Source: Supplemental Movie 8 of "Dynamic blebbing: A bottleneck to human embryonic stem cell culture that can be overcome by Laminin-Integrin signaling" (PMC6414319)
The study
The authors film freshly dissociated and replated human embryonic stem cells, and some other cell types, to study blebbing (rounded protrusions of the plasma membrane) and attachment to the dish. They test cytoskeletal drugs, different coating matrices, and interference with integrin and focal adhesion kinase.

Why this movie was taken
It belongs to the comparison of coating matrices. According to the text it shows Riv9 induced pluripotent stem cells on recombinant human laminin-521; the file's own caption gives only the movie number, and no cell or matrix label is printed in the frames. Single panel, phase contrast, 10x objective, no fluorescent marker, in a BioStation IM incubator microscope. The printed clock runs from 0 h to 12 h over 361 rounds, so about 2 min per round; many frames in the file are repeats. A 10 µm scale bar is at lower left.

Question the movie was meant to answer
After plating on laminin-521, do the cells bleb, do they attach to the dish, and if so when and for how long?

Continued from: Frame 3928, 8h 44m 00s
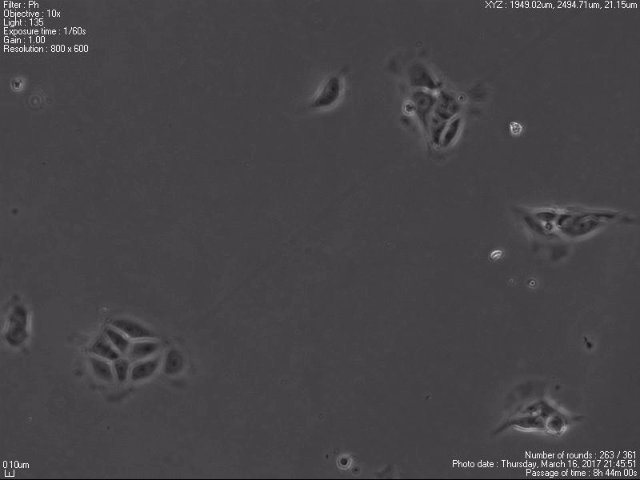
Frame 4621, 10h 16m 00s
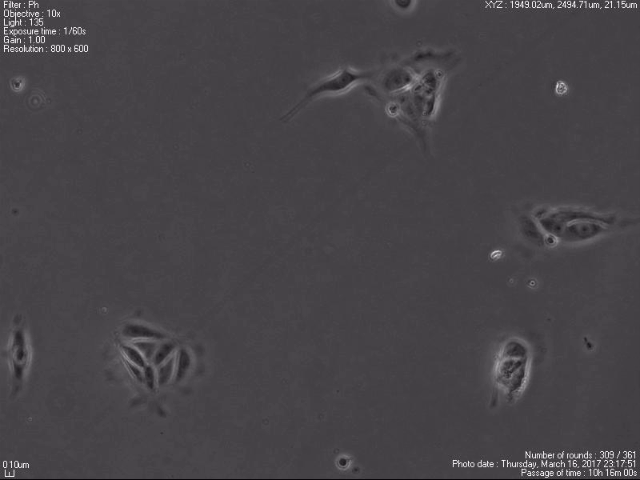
The lower-right unit, the pair plus the former blebbing cell, has become a migrating group, and its tails show the rear releasing in steps. It loses its distinct round body by about 9 h, is still rounded at one side at 9 h 12 min, then re-spreads and advances toward the far-right group behind a thin fan. Two long tails stretch out behind by 9 h 44 min and are mostly withdrawn by 10 h 16 min, leaving a compact oval. Myosin probably pulled against persistent integrin contacts until they gave way. At least three cell bodies with seams between them can now be made out inside it, so the blebbing cell probably joined rather than died, but the beaded rear margin may be renewed small blebs or retraction remnants.

The single cell beside the upper cluster stretches into a long-tailed spindle, and its front now reaches the cluster's edge, so a junction may follow. The left colony takes its partly separated cell back into a radial packing of elongated cells, suggesting cadherin contacts can loosen and re-form. The left-margin cell narrows to a spindle without obvious blebs.

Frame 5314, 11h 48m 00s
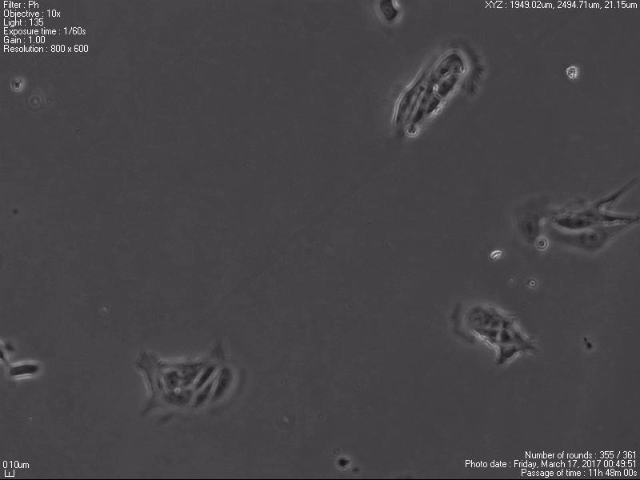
The left-margin cell divides and its daughters spread again, so cells on laminin-521 are still healthy enough to complete mitosis late in the filmed 12 hours. It shortens from a spindle to an oval by 10 h 36 min and a smooth sphere by 10 h 48 min, as expected when mitotic cells loosen adhesions and stiffen their cortex. It stays round for about 24 minutes, and by 11 h 16 min it is two bright daughters. They lose brightness and flatten from 11 h 24 min, parting slowly with a clear border between them. No blebs are visible, though brief ones at cytokinesis could be missed.

The single cell joins the upper cluster: its tail shortens, and by 11 h 32 min it lies within a compact column led by a thin fan, probably through new cadherin contacts and actomyosin pull. The lower-right unit also crawls fan-first, with pointed trailing corners instead of beads, favouring retraction remnants over renewed blebs. The left colony drifts toward its smooth, fan-bordered side, while the opposite margin curves inward between sharp corners, probably under tension between adhesions.

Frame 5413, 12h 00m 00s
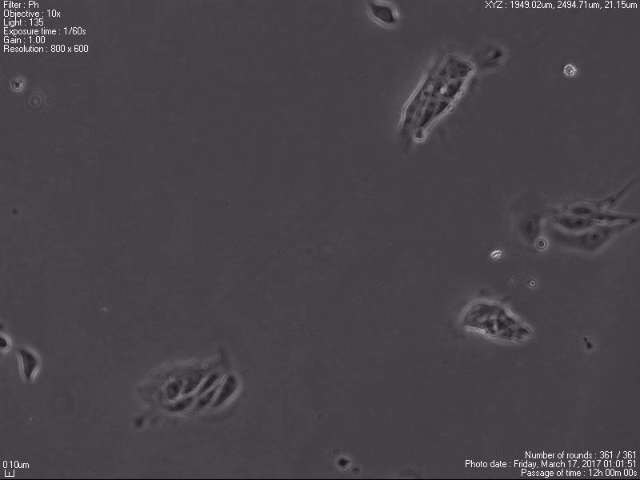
Over the last 12 minutes the groups stay attached but reset their leading edges, so grip on laminin-521 remains dynamic to the end. The left colony fills its taut, inward-curving margin with a thin rounded sheet by 11 h 52 min, while the fan opposite recedes. Branched actin has probably overtaken tension there, so the drift I described has no fixed front. One corner persists as a dark knob on a stalk, more likely a retraction remnant than a bleb.

The upper cluster collapses its broad fan into a narrow arm ending in a paddle, as if only a few adhesions held. The lower-right unit pulls in its trailing corners and loses its side fan, becoming compact. One left-margin daughter curves into a teardrop, consistent with re-spreading after mitosis.

No attached cell clearly blebs at 12 h. Overall, early blebbing overlapped with attachment within the first hour and subsided unevenly. In one cell it came back in bouts until about eight hours, interrupted by spreading and an apparent division, though bouts shorter than the four minutes between images could be missed.

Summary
Freshly dissociated stem cells probably balance two actin systems. Myosin tension drives membrane blebs, while integrin grip on laminin lets actin push out thin sheets and hold them. At 0 h most cells are round and bright, and several are knobby. Over 4–12 min the knobs appear, vanish and move, as expected of live blebs. From 16–20 min low scalloped borders replace knobs around the elongated group, and the last clear laggard flattens by 52 min. Edges keep retracting and regrowing. Two bodies among the lower-edge cells turn bright from 1 h 08 to 1 h 52 min and never re-spread, probably dying. The corner cell rounds by 2 h and forms two spheres by 2 h 12 min, an apparent division with no lasting seam. By 5 h 40 min the left colony has polygonal cells with straight seams, suggesting re-formed cadherin junctions under tension. Groups then crawl behind thin fans and rearrange internally. A single cell joins the upper cluster by 11 h 32 min, and the left-margin cell is a sphere at 10 h 48 min and two daughters by 11 h 16 min. At 12 h the remaining groups are still attached and remodelling.

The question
The cells bleb and attach, so the movie answers partly. Blebbing is present at 0 h and clearest at 4–12 min. Flattening starts around 16–20 min, involves nearly all cells by 52 min, and usually lasts to 12 h or until cells leave view, apart from mitotic rounding and the two lost bodies. One bright granular body that enters at about 52 min drifts through the field and never settles. Blebbing overlaps attachment and mostly fades after the first hours, but the corner cell blebs in bouts until about 8 h 08 min, with spread spells between. The oval pair flattens by 36 min without visible prolonged blebbing. Exact durations are uncertain: images are four minutes apart, longer than a typical bleb cycle, and the time from plating to clock zero is unknown. The field also loses contrast over the first 50 minutes, so fading halos alone overstate flattening. Adhesions are inferred from shape, and one matrix alone cannot show a laminin-521 effect.

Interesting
1. Low patches replace knobs around the elongated group and lower-edge cell (12–20 min), and the small cell's dark knob broadens in place. Blebs might touch laminin and seed adhesions that become lamellipodia, or ruffles may simply replace them. Confidence is low to moderate. Fast imaging of membrane, F-actin and paxillin, with and without α6 integrin blockade or Arp2/3 inhibition, would separate these.

2. The corner cell is smooth for about an hour before and during its apparent division, blebs again from 2 h 44 min, and stops after a migrating pair touches it (8 h 12 to 8 h 20 min). An unfinished division might leave the cortex unstable and cadherin contact might calm it, but the cell also blebbed before dividing and paused on its own, for example at 7 h 20 min. Confidence is high for the sequence, low for either cause, from one cell. Nuclear and myosin reporters, with wild-type or E-cadherin-null neighbours, would test it.

3. Colonies switch fronts without losing cohesion: between 11 h 48 min and 12 h the left colony fills its taut margin while the opposite fan recedes. Fronts may compete for Rac activity or tension. Confidence is high for the switch, low for the mechanism. Rac biosensors, traction microscopy and local photoactivation of Rac could test it.

